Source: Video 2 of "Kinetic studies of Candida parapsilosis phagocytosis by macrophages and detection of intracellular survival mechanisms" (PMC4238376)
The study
The authors mix Candida yeasts (C. parapsilosis, C. albicans, C. glabrata) with mouse or human macrophages, film them live for up to 6 h on a spinning disk confocal microscope (40x oil objective, 37°C, 5% CO2), and compare how the macrophages and the fungi behave.

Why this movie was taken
It is one of a set of example movies of single macrophages of the mouse J774.1 line (one figure legend says J774.2) with C. parapsilosis; this one concerns the yeast form of the fungus. The C. parapsilosis strain (CLIB 214 background) makes GFP from a constitutive promoter, so fungal cells are green; macrophages have no green label and appear in the grey transmitted-light image. The general protocol adds LysoTracker Red for acidic compartments, but no red is evident in the two frames checked. Fungal cells were added at about 3 per macrophage. Single panel. The number at upper right runs from 0 to 299; the legend of the matching figure gives such numbers in minutes. Scale bar 10 µm.

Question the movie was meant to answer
How do a macrophage and C. parapsilosis yeast cells behave towards each other over time?

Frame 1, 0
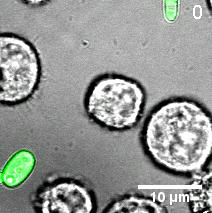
The system is a meeting between a phagocyte and its prey: J774 mouse macrophages and *C. parapsilosis* yeasts making GFP constitutively. From other work, macrophages recognise fungal wall sugars through receptors such as dectin-1 (β-glucan) and mannose-binding lectins. Contact triggers actin-driven membrane to wrap the particle into a phagosome, which then acidifies and fuses with lysosomes. The yeast, meanwhile, can keep budding, so the film tests how readily the macrophage finds and engulfs fungi, and whether they survive or multiply. Constitutive GFP marks fungal cells and their daughters, but does not by itself report killing.

At clock 0 the two sides have not engaged. The macrophages are rounded, about 9–12 µm across, with granular, vesicle-filled cytoplasm and no broad lamellipodia, so they are probably weakly spread; one bears fine surface projections, likely filopodia or microvilli that could sample its surroundings. An ovoid yeast, roughly 7 by 4 µm, lies free a few micrometres from the nearest macrophage, with GFP throughout its cytoplasm and possibly a bud or neighbouring cell at its outer pole. A second, narrower fungal cell is only partly in view. No visible macrophage contains GFP-labelled fungus, so uptake here has yet to begin.

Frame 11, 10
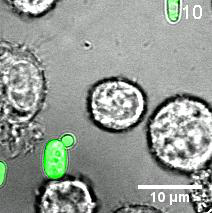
The left macrophage has switched from rounded to actively spreading, while the yeasts are still carried about passively. Its thick dark rim thins, an oval likely to be the nucleus becomes visible, and by clock 7–10 a ruffled sheet pushes several micrometres out from the side facing the yeasts. Its neighbours stay rounded, so a focus shift is an unlikely cause. Rac-driven actin branching probably powers the ruffle; its direction could reflect sensing of fungal products, or ordinary spreading that happens to point that way.

The bud suspected earlier is confirmed: a daughter about 2 µm wide, with GFP, stays attached while the mother tumbles through roughly half a turn. *Candida* yeasts lack motility, so fluid movement probably turns and moves them. Other yeasts come and go beside it. By clock 10 the mother's unbudded pole appears to touch the macrophage below, but no membrane cup surrounds it: contact, perhaps binding, not uptake.

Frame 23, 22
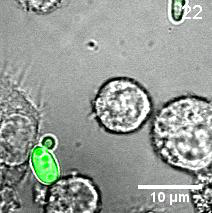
The left macrophage is now migrating, not just spreading: its earlier ruffle looks like a leading edge that the cell body followed. Its probable nucleus moves about 8–9 µm toward the yeast side in 12 min, roughly 0.7 µm/min, within the range of 1.0 ± 0.5 µm/min reported for J774 cells given this fungal strain (PMC4602145). Fine straight threads fan out behind it, probably retraction fibres left where the rear peels off its adhesions. Actin assembly in front and myosin-driven contraction behind probably power this. A chemical cue from the fungus could guide it, but one short path cannot exclude chance.

Its front runs into the lower macrophage: both throw curved sheets into the space between them at clock 14–16, and a vacuole almost 3 µm wide stands behind the left cell's front by 17, without GFP. Colliding ruffles may have trapped fluid there as a macropinosome, though closure is not seen.

By clock 20–22 the left macrophage's flank meets the budded mother. That yeast has stopped tumbling, and its unbudded pole stays against the lower macrophage even as that cell shifts slightly, so receptor binding now seems likelier. It is held between two phagocytes, still with no enclosing cup. The bud's dimming follows focus changes, so it does not indicate GFP loss. The other yeasts drift along the advancing macrophage and are carried out of the field by clock 14, so they are not seen to be eaten.

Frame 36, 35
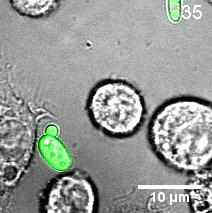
The left macrophage has stalled and begun probing with its membrane. Its probable nucleus advances no further, but by clock 35 curved membrane folds, absent at clock 33, rise a few micrometres from its flank beside the bud. So fast a protrusion suggests a burst of actin assembly. The folds could be the start of a phagocytic cup triggered by receptor contact with the yeast wall, or an ordinary exploratory ruffle; they do not yet enclose the bud. The round vacuole present in this cell since clock 17 still shows no GFP, so it offers no evidence of an ingested yeast.

The yeast is held less firmly than I suggested: it shifts about 2–3 µm and rocks back and forth, while its unbudded pole stays at or close to the lower macrophage. This fits a loose attachment there, with fluid or cell movement probably swinging it. The bud stays attached and about 2 µm wide, so no growth is measurable over 13 min.

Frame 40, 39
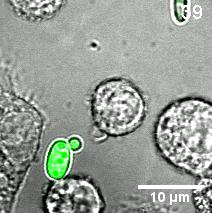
The left macrophage has abandoned the membrane folds beside the bud: they shrink by clock 36 and are gone by 37, leaving a smooth, taut edge. That favours an exploratory ruffle, in which branched actin assembles and then disassembles within minutes, over the nascent phagocytic cup I raised earlier. The cell itself barely advances once the drift of the whole field is allowed for.

The yeast stays outside, its unbudded pole at or close to the lower macrophage, and between clock 37 and 38 it swings so that the bud points toward the central macrophage. That cell had been inactive, but by clock 39 it puts out a looped membrane fold about 2 µm long on the side facing the bud, still 1–2 µm short of it. Local actin polymerisation probably drives this; sensing of the yeast or chance are both possible. The thinner rims of the rounded cells may be partly a focus change, so I would not call this spreading yet. The bud has not measurably grown.

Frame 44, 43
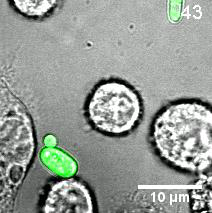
The yeast is still outside and only loosely held, and none of the three macrophages around it has begun to engulf it. Between clock 39 and 40 it swings back, so the bud again lies beside the left macrophage, and its unbudded pole slides roughly 3 µm along the top of the lower one. A yeast bound tightly by many receptors would be expected to pivot about a fixed patch, so this favours weak adhesion or mere contact, with fluid or membrane movement probably turning it. From clock 40 it largely keeps that orientation, close to two phagocytes, without a visible cup.

The central macrophage's fold is gone by clock 40, which fits another brief exploratory ruffle rather than pursuit of the bud. Rims thicken on the rounded cells together as focus shifts, supporting the view that their earlier thinning was not spreading. The left macrophage makes no clear advance, and its now sharper vacuole still lacks GFP. The attached bud shows no measurable growth.

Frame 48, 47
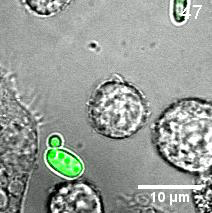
The macrophages keep extending and withdrawing membrane, but nothing turns this into uptake. The yeast touches the left macrophage with its bud at clock 44, while its flank lies against the lower cell. It then swings upright by 45–46, bud toward the central macrophage, and tips back by 47, leaving the left macrophage's edge. Touching two phagocytes without being held supports weak adhesion, perhaps because too few receptors are engaged to trigger a cup.

The central macrophage puts out small folds at changing sites, on its left side at 46 and at the top by 47. Their scattered directions favour spontaneous actin ruffling over sensing of the bud. Short spikes, probably filopodia or retraction fibres, stand out on the left macrophage's flank near the bud, though a focus shift sharpens them. That cell starts migrating again: its vacuole moves about 2 µm in its earlier direction by 47, carrying the cell body past the yeast instead of toward it. Its vacuoles lack GFP.

The bud remains about 2 µm wide, so growth since clock 10 has been slow or arrested; the yeast may be in lag phase.

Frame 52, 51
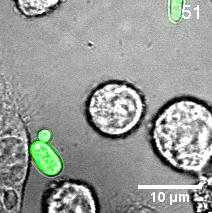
The yeast changes partners: it comes away from the lower macrophage and settles against the left one, again without being engulfed. At clock 48 it stands upright with its flank against the left cell, then tilts. From 49 to 51 it keeps nearly the same angle, with the shoulder beside the bud neck at or very close to that macrophage's edge, while a narrow gap opens at its unbudded pole. Unless a process too fine to see bridges that gap, the earlier attachment was weak. The steadier new position could mean receptor binding, but three minutes is too short to tell.

The left macrophage does not reach out for the yeast. Allowing for field drift, its flank stays put or withdraws slightly, so fluid probably carried the yeast across; meanwhile the cell body slides on past it, the vacuole moving another 1–2 µm by 51. Its membrane shows no cup, and its vacuoles lack GFP.

The central macrophage's top fold is gone by 49–50, and the lower cell's outline buckles briefly at 49, fitting continued short-lived cortical remodelling. The thicker rims on all rounded cells reflect focus. The bud has not measurably grown.

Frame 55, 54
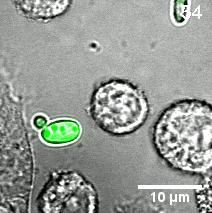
The lower macrophage still had a hold on the yeast, or regained one. At clock 53 a thin, curved thread about 2 µm long links that cell's upper surface to the mother's unbudded pole, as the yeast rises away from it. The thread is probably a filopodium or a membrane tether drawn out from a small adhesive patch. In other macrophages filopodia can reel in bound particles, but here the yeast is not pulled closer.

By 54 the thread is no longer visible and the yeast has swung through about 80°, leaving the left macrophage with only its bud nearby and pointing its unbudded pole toward the central one. Release of the tether would explain the swing. The lower macrophage, after raising a fold at 53, pushes its surface up by about 1.5 µm, short of the yeast and without a cup. Focus changes account for the bud's dimming, and it has not measurably grown.

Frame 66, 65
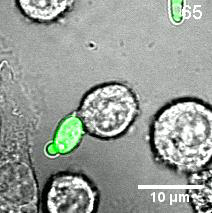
The central macrophage now catches the yeast and begins to grip it, the first contact to look like real binding. The mother's unbudded pole nearly touches it at clock 55, then backs off. At 56 the macrophage puts out a small fold toward the pole, and at 57 a hair-thin process, probably a filopodium, spans most or all of the roughly 2.5 µm gap. It is not visible at 58, with the yeast no nearer, so a filopodial hook, known from macrophages picking up bacteria (PMC3791455), remains only a possibility; drift could equally have brought the pole into contact by 60.

From 60 to 65 the yeast rotates roughly 60° while that pole stays on the macrophage, the pivoting about a fixed patch missing from earlier contacts. The macrophage also responds: membrane hugs the pole by 61, a looped fold rises beside it at 63, and by 65 the cell bulges toward the yeast. Receptor engagement of wall sugars is probably driving local actin assembly, making this the best candidate yet for a phagocytic cup. Most of the mother and the whole bud remain outside, and the bud has not measurably grown.

The left macrophage is giving up its old direction: its probable nucleus, now some 6 µm beyond its place at 43, stops by about 60, while a thin sheet with ruffles spreads from the former rear from 61.

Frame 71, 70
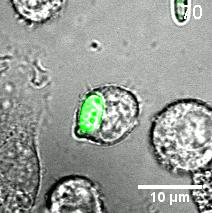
The central macrophage engulfs the budded yeast, confirming the phagocytic cup suspected earlier. By clock 66 its membrane spreads from the gripped pole along the mother's flank, and by 67 roughly half the mother is sunk into the cell with the bud still outside. A thin membrane outline runs around her outer side by 68, and by 70 the outline appears continuous, stretched into a corner over the bud. The mother is drawn in about 4–5 µm and turns nearly parallel to the macrophage's edge.

After more than 40 min of failed contacts, uptake takes about 8–10 min from the lasting touch at 60, close to the 6.2 ± 3.4 min reported for J774 cells and this strain (PMC4602145). Receptors probably zip along the wall as actin drives the membrane forward, and myosin contraction probably helps pull the yeast inward. One focal plane cannot prove the phagosome has sealed, especially around the bud. The bud's dimming probably reflects focus, and the mother's persistent GFP says nothing yet about killing.

The left macrophage reverses polarity: bold ruffles fold at its former rear by 69–70, and its probable nucleus turns back that way by about 2–3 µm. It leaves the lower cell without having fed.

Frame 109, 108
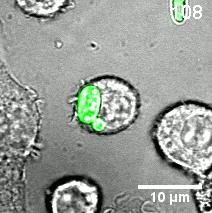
The central macrophage keeps its catch: mother and bud have now stayed within its outline for nearly 40 min, supporting complete engulfment. By clock 76 the stretched membrane corner has relaxed and the cell is round again, with the bud clearly inside, probably as cup actin disassembles and cortical tension restores the shape. The bud's GFP is distinct again, confirming that its dimming was a matter of focus.

The yeast then turns slightly, so that from 95 the bud points further into the macrophage, but the mother remains at the periphery. Phagosomes often move inward along microtubules; here the bulky cargo may limit that.

Neither yeast cell measurably grows: the bud is still about 2 µm wide. Because growth was already stalled outside, phagosomal stress need not be the cause. Retained GFP suggests an intact yeast plasma membrane, but proves neither survival nor phagosome acidity.

The left macrophage completes its turnabout. Its probable nucleus travels another 6–7 µm back by about 87, roughly 0.4 µm/min, then stops level with the central cell; there the body bulges while the flank it left narrows into a tail. Ruffling at the former rear probably set up the new front. Chance repolarisation or sensing of the feeding neighbour could have triggered it.

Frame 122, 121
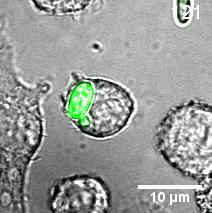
The central macrophage holds its meal without visibly processing it, while membrane activity continues around the yeast. Mother and bud stay together at the cell's periphery, with crumpled macrophage membrane outside the mother, consistent with full engulfment. The yeast turns only about 15°, and the whole cell shifts roughly 1–1.5 µm toward the left macrophage after field drift is removed, so the yeast is largely carried along with it. Still no inward transport is evident.

The left macrophage keeps putting out folds from its upper flank: they appear by clock 110, loop close to the central cell at 119, and shrink to a rounded tip by 121. The central cell raises short projections on its facing side at 119 and 121. Repeated actin-driven ruffling probably explains both; sensing of the neighbour or its cargo is only a possibility.

The bud, dimmer and ring-like at 121 probably because focus shifted, has not measurably grown. Persisting GFP still leaves the yeast's fate open.

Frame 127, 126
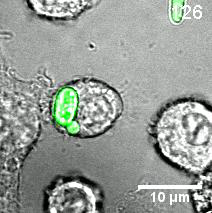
The central macrophage carries its engulfed yeast up to the left macrophage, and ruffling from both cells closes most of the gap between them. Allowing for field drift, the central cell moves roughly 1 µm in five minutes, and the mother yeast slightly more as it turns about 15–20° upright. Crumpled folds join the space beside the yeast from clock 123, a loop about 1 µm across shows there only at 125, and by 126 a frilled sheet from the left cell reaches the central one. Such rapid turnover fits continued actin-driven ruffling. The cells probably touch, but one plane shows neither stable adhesion nor membrane fusion, and the yeast is not passed across.

Mother and bud stay within the central macrophage, with no measurable growth; the bud's fuller GFP follows the focus shift. The same shift reveals a round body about 4 µm wide in the right macrophage, probably its nucleus with dark nucleoli, rather than a newly formed vacuole.

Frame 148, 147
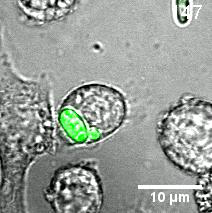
The left macrophage advances against the central one, which keeps its engulfed yeast but lets it swing around the cell's edge. By clock 133 the left cell throws out an angular, looped fold beneath the contact zone; by 136–140 a broader sheet fills that corner, moving the front forward about 2 µm after field drift is removed. By 147 the crumpled ruffles give way to a straight front. Branched actin assembly probably builds the sheet, and the distinct boundary between the two cells argues against fusion.

Mother and bud travel about 2.5–3 µm around the periphery, the mother turning roughly 45°, with nearly half of this after 144. Because her orientation and position turn by similar amounts, the macrophage may be rolling as a unit; transport of the phagosome along the cortex is the alternative. Movement inward remains unconvincing.

The lower macrophage ruffles too, on its side near the left cell from about 130, and briefly extends a spike or fold toward its bud-bearing neighbour at 144. The bud shows no measurable growth, and retained GFP still cannot settle the yeast's fate.

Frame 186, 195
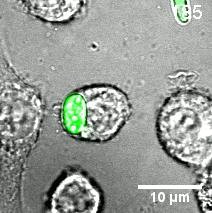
The left macrophage lets go of its yeast-bearing neighbour. At clock 160 it still tapers to a narrow contact with the central cell, but by 163–166 a gap has opened, and by 185 it is about 3 µm wide, bordered by a smooth, rounded edge. Weak adhesion and actomyosin retraction probably explain this. The clean parting confirms that the cells neither fused nor passed the yeast across.

The lower macrophage drinks instead of eating. At 150 it throws out an arm about 7 µm long ending in a flared sheet; at 151 the flare curls into a ring, and by 152 a vacuole about 3 µm wide, without GFP, sits in the cell. It shrinks and darkens after about 160. This is most simply macropinocytosis: ruffles collide and seal around fluid, as shown in other macrophages (PMC8355319). So these cells close membrane cups readily with no yeast inside.

The central macrophage keeps mother and bud at its periphery. Most of their earlier swing reverses: the mother turns roughly 40° back to upright by 179–185, while her position around the cell shifts by a similar angle, favouring whole-cell rocking over directed phagosome transport. The bud stays about 2 µm wide through 179; at 185 it is dim and blurred, probably out of focus. About 115 min after uptake, neither clear growth nor visible breakdown is evident.

At 183–185 the right macrophage raises a looped membrane sheet, probably a large ruffle.

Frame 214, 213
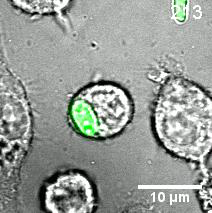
The two macrophages separate further while the central one keeps its engulfed yeast. The gap roughly doubles, to between 5 and 6 µm, as the left cell's edge withdraws about 1.5 µm and the central cell rounds up and shifts about 1 µm away. At clock 190 fine threads still span the gap; by 199 short spikes on the left cell are the clearest remnant, yet at 211 a curved process some 3 µm long from the central cell meets a faint thread from the left one. Contact has thinned to filopodia or retraction fibres, not ended.

Between 194 and 199 the mother tilts about 15–20°, then holds that angle. Her position around the cell shifts similarly, again suggesting whole-cell rocking. The bud regains its GFP by 190, confirming that its dimming was focus, and remains about 2 µm wide: still no clear growth or breakdown.

The right macrophage's loop collapses by 194, then a frilled sheet regrows and the cell tapers toward it by 213, probably as actin-driven polarisation. The upper macrophage extends a process about 3 µm long.

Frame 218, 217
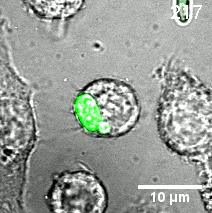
The central macrophage still holds the budded yeast without visibly digesting it or letting it grow, about 147 min after uptake. Mother and bud remain joined at its periphery, with a thin macrophage rim outside the mother, and her tilt is nearly unchanged. The bud's GFP becomes distinct by clock 216 as the dark macrophage rims thin throughout the field, so this is refocusing rather than new expression. It remains about 2 µm wide. The lack of growth fits arrest of the yeast cell cycle, but a slow or damaged yeast could look the same.

Around it, the macrophages keep remodelling their surfaces. The upper cell's 3 µm process is gone by 214, a short spike shows at 215, and a straighter process of about 2–3 µm stands there by 217, probably through rapid actin assembly and disassembly. The right cell's frilled sheet narrows, though focus may exaggerate this. The left cell shows no clear further retreat; fine threads still line its flank.

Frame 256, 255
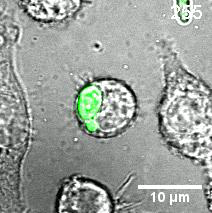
The central macrophage still holds the budded yeast about 185 min after uptake, and its behaviour still looks like containment without visible digestion. The mother's tilt turns by some 35–40° through upright, and both yeast cells move about 30° around the macrophage's edge in the same direction. Their joint motion again favours rocking of the whole cell over directed phagosome transport. The bud remains attached and about 2 µm wide; the persistent GFP and absent growth fit an intact but arrested yeast, without proving viability.

The surrounding macrophages polarise differently. The right cell's frilled end becomes a tapering process extending roughly 3–4 µm beyond its earlier tip, with looped membrane at 236 and 249, probably from continued actin-driven ruffling. The lower cell raises a ruffle at 242, then by 255 has spikes about 4 µm long on the side toward which it has shifted roughly 1 µm, so filopodia or membrane folds seem likelier than retraction fibres. The left cell withdraws about another 1 µm, showing no renewed interest in the yeast-bearing neighbour.

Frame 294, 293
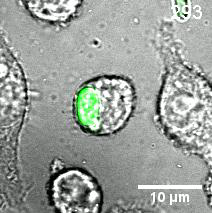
The central macrophage still contains the budded yeast without clear growth or breakdown, about 223 min after uptake. Mother and bud stay joined at its periphery and, mostly after clock 280, swing about 20° around the cell edge while the mother turns by a similar angle, again fitting whole-cell rocking. The bud's GFP becomes faint at 287–293, as it did briefly at 268, both times with thick dark rims on neighbouring cells. Focus is the likeliest cause, though loss of bud integrity cannot be excluded at the end.

The lower macrophage reverses its protrusive side: its spikes give way to a frilled ruffle at 268 that fades by 280, then spikes and a small ruffle arise on the opposite side as the body shifts about 1 µm that way. Actin polarity has probably switched. The right cell's process forks into looped tips at 274 and reaches about 2–3 µm farther by 293, but its body does not follow. The left cell's upper flank retracts.

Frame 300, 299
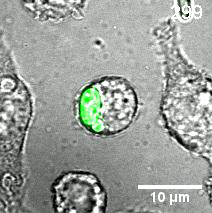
The film ends with the central macrophage still containing an intact-looking, unreleased yeast, about 229 min after uptake. As focus shifts, the bud's GFP becomes distinct again by clock 298–299, which removes my doubt about its integrity at 293: the dimming was optical. The bud is still attached and about 2 µm wide, and the pair barely turns. So this macrophage contained its prey without visible digestion, while the yeast neither enlarged its bud measurably, filamented nor escaped. That fits growth arrest, but constitutive GFP cannot show whether the yeast is alive or its phagosome acidic.

The neighbours keep remodelling without engaging it. The left cell's short spike is gone by 294 and its upper flank retracts further, leaving a blunt bulge, probably through actomyosin contraction. The lower cell's small ruffle shrinks and disappears by 299. The right cell's process broadens and bends at its tip, probably by continued ruffling; its nucleus fades with focus.

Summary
A macrophage must find a yeast, bind its wall and wrap actin-driven membrane around it; the yeast may resist, grow or arrest. At clock 0 the J774 cells were rounded and the budded *C. parapsilosis* yeast was free. The left macrophage spread and migrated (clock 7–22), paused, then slid on past the yeast (43–60). From about 10 to 54 the yeast touched or nearly touched two macrophages, including a brief tether from the lower cell at 53, without uptake. Nearby ruffles came and went within minutes.

The central macrophage sent a fine process toward the yeast at 57 and at 60–65 gripped its unbudded pole, probably through wall-sugar receptors. By 66–70 its membrane had risen along the mother and enclosed her in the focal plane, and by 76 the bud was clearly inside too. The left macrophage meanwhile reversed direction (61–87), ruffled up to this cell by 126 and had parted by about 163–166, without visible fusion or transfer. The lower cell formed a large vacuole from a curled ruffle at 150–152, probably a macropinosome.

Until 299, mother and bud stayed GFP-positive at the macrophage's periphery, mostly moving with the cell, without visible digestion, measurable bud growth, filamentation or escape.

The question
The movie answers this partly. It clearly shows one macrophage capturing a budded yeast that drift, perhaps with a filopodium, delivered: free at clock 0, loosely held without a cup at 43, bound at 60–65, enclosed at 70 and still inside at 299. Earlier contacts failed, so touching alone was not enough, but once bound the yeast was enclosed in 8–10 min, near the 6.2 ± 3.4 min reported for J774 cells and this strain (PMC4602145). After uptake the macrophage contained the yeast for about 229 min, and the yeast neither enlarged its bud measurably nor escaped.

The movie does not show whether the yeast lived, whether the phagosome sealed fully or acidified, or how typical this is: constitutive GFP is no viability marker, no acidic-compartment signal is evident, and only one uptake is seen.

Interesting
1. The right macrophage ruffled on the side facing a second, stationary fungal cell at about 185, and by 299 its process ended close beside it. This could be chemotaxis or chance; confidence is low. Tracking many macrophages around live, killed or no yeasts would test it.

2. The bud stayed about 2 µm wide from clock 10, so its growth stalled before uptake. In another film of this study an ingested yeast put out a bud and clearly enlarged it within about an hour, so neither the phagosome nor the set-up stops growth in every cell. Lag phase, cell-cycle arrest or damage could explain the stall here. I am confident of the stall, not its cause. Filming yeasts without macrophages, with viability and cell-cycle reporters, and recovering ingested cells would test this.

3. The rounded central macrophage ate the yeast by its unbudded pole, while the spread, migratory cell touched it without uptake, and the lower cell later closed a probable macropinosome, so a general inability to ruffle and seal membrane is unlikely to explain its failure. Receptor number or exposed wall ligands may matter, but the same pole also failed at the lower cell; confidence is low. Dectin-1 and β-glucan staining, with yeasts placed by optical tweezers, could separate macrophage state from contact site.

